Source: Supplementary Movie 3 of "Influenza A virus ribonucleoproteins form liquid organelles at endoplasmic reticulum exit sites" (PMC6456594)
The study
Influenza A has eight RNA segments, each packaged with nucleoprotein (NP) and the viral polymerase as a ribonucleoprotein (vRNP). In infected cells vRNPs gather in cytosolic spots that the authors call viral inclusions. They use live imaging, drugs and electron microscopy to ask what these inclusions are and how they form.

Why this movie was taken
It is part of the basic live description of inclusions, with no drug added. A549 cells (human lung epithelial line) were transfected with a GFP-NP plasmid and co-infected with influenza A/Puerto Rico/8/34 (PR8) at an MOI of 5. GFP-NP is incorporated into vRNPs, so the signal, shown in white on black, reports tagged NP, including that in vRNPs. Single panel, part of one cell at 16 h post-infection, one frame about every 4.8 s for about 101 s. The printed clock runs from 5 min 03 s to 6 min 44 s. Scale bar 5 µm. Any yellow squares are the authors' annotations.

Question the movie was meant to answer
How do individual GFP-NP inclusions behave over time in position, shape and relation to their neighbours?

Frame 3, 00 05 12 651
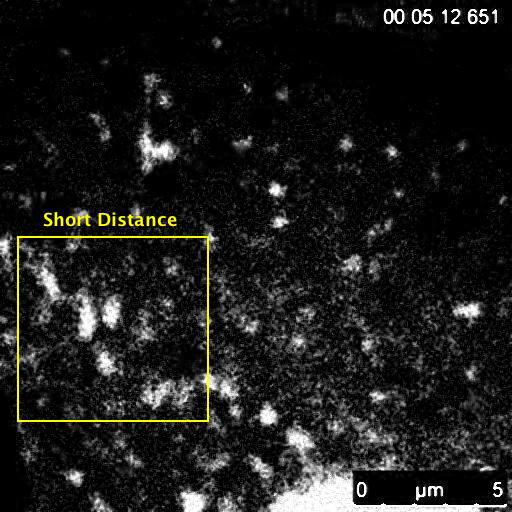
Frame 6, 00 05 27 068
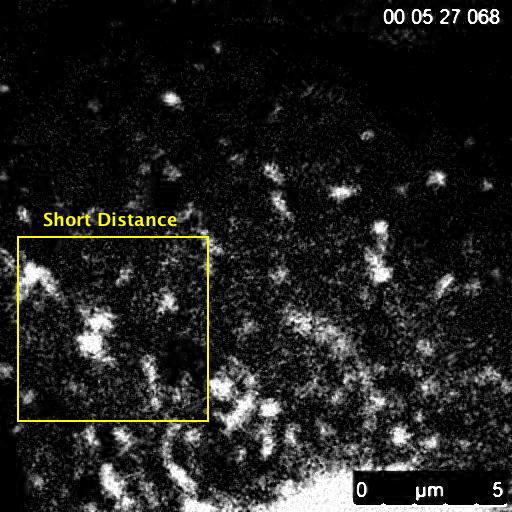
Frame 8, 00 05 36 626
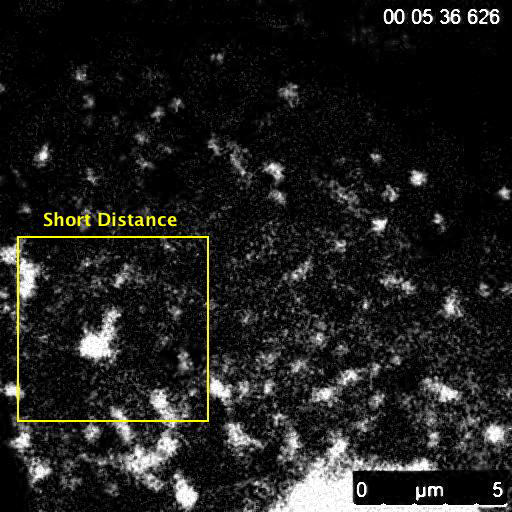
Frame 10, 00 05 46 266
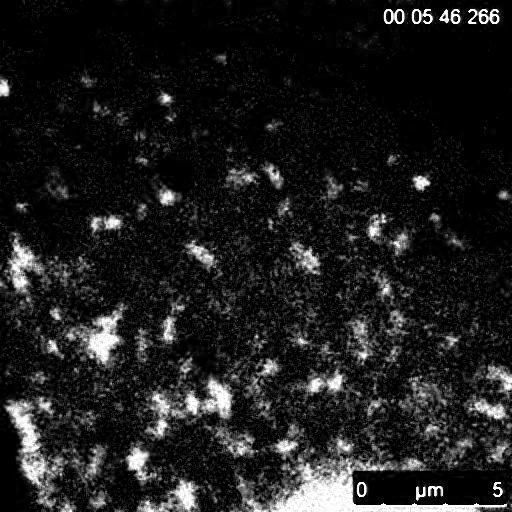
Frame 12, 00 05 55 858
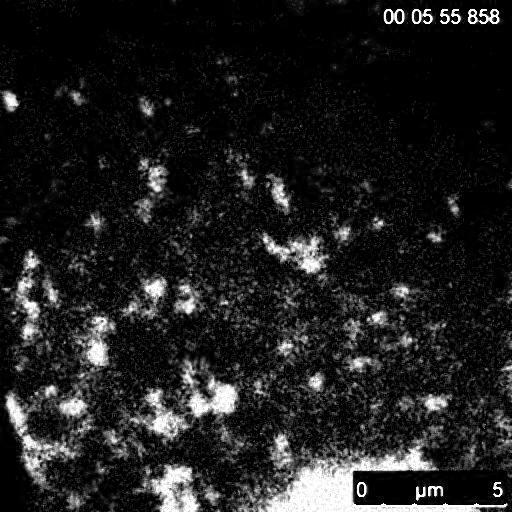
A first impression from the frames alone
The same outward corridor seems to carry a chain of small inclusions at both ends of the movie. Seen: at frame 3 beads extend outward from the branched outer cluster. At frame 21 a beaded line roughly 3 µm long lies over almost the same stretch, and frame 22 has one brighter elongated spot on it. Small spots also lie there at frames 16, 18 and 20. The frame 21 chain is not in the notes. Known: vRNPs associate with Rab11 membranes that motors can move on microtubules. Inference: a lasting track or membrane tubule may be used repeatedly by different inclusions, so the route outlives its cargo. The frame 22 spot may be beads gathered on it. With about 40 to 50 spots per frame, chance alignment is a real alternative.

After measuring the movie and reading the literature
Lasting transport corridor not supported; one brief chain
A string of influenza inclusions seen in one frame of one cell is real, but the apparent reuse of its path about 90 seconds apart is no more than randomly placed lines give, and the string may be material from one inclusion spreading outward and gathering again.

The test that would settle a lasting route, a microtubule, ER or Rab11 marker in this cell, cannot be run on these movies. What can be tested is whether the same line is used more than chance, in one cell and 22 frames. It is not.

The frame 21 chain is real: about 2.8 µm long, the best line in the dim outer cytoplasm in any frame, and better filled than any of 3,000 matched random lines. It is not unique in the whole upper area; by a flank-corrected score four other frames hold stronger lines elsewhere.

Reuse fails. In frames 1-20 occupancy of the line is slightly above the random median but not significantly (p=0.19-0.24), and its next-best frame is unremarkable (p=0.11). Frame 3 has two separate spots and a thin stem, tilted 15 degrees from the later chain and full of gaps. The outer spots of frames 15-21 are most simply one parked inclusion. The bright spot of frame 22 lies across the chain. Early and late average patterns share nothing (r=0.02), although interleaved frames give 0.62.

Locally, one event is seen. Between frames 20 and 21 an inner branched inclusion lost about 68 units of signal and the outer path gained about 73; frame 22 shows a compact bright spot there. None of 18,960 random boxes and times matched this combination. But the box was drawn around the event, totals are flat only for some box sizes, and signal had just risen by 70% from elsewhere. That one inclusion spread outward and regathered is therefore an inference, about 55% likely. Scan smear, chance alignment or focus change remain possible; long objects do lean towards the vertical, as smear or radial transport would predict.

Other movies do not rescue the corridor, though two results lean its way: a linear place in Movie 24 scores in five frames, and lines in Movie 25 stay for roughly 10-30 s. Both may be rows of persistent inclusions, and neither shows separate cargoes using a path. The nocodazole cell scored only at its drawn box; one cell allows no drug claim.

The paper describes fission, deformation and exchange, not this corridor. The nearest work I opened tracked vRNP runs averaging 2.68 µm along microtubules; Rab11 foci also split, merge and stall. Nothing new is established.

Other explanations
(1) Lasting microtubule, ER or Rab11 tubule reused by successive cargoes: about 15%. For: known vRNP transport; every occupancy value slightly above the null median; lasting or returning linear sites in Movies 24 and 25, though these look like rows of persistent inclusions. Against: p=0.11-0.24, 15 degree tilt difference, frame 22 orientation.
(2) Motion blur or scan smear of one fast particle: about 15%. For: long objects lean to the vertical, 131/83/106 for 0-30/30-60/60-90 degrees (chi-square 10.8, p=0.0045, but objects are not independent); signal similar in frames 21 and 22. Against: the outer bead was there before; net motion is outward, against an assumed top-down scan, which would shorten it. Radial transport would also give vertical bias; scan averaging was not found in the Methods passages read.
(3) Chance alignment or focus change of independent spots in frame 21: about 15%. For: variable box totals. Against: the free-search result in the dim zone.
Drift, repeated frames and bleaching do not explain it: neighbouring frames correlate 0.33-0.53 and the mean is stable apart from a small odd/even alternation of unknown cause.

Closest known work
Nearest: PMC3120830 (passages opened): vRNP puncta move intermittently along microtubules in both directions, mean run 2.68 µm, some maxima above 5 µm/s, at 0.25 s. Same: run length close to this chain. Differs: retrieved passages do not test reuse of one route.
PMC6946661 (passages opened): Rab11A foci move mainly on microtubules, split, merge and stall; vRNP motion partly persists without microtubules.
PMC10695400 (passages opened): inclusions fuse, divide and slide; ATG9A depletion elongates inclusions.
PMC4792379 (passages opened): no route result in them.
PMC5680169 (abstract only): vRNPs on tubulated ER.
Left as new: nothing established; only the untested possibility of route reuse.

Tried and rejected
Parallel-line comparison suggested excess occupancy; matched random lines did not. First cross-movie search was contaminated by scale bars and clocks; repeated with masks, where Movie 8 output was cut off. Medians for DMSO 0.25 and nocodazole 0.08 compare one cell each of unlike brightness; no drug effect claimed. Movie 25 half-against-half r=0.80 is dominated by stationary inclusions. Movie 24, whose clock ends just before, could not be registered (best 0.68, no preferred scale). My first draft called the local signal conserved; box-size tests weakened that and I lowered the likelihood from 70% to 55%.

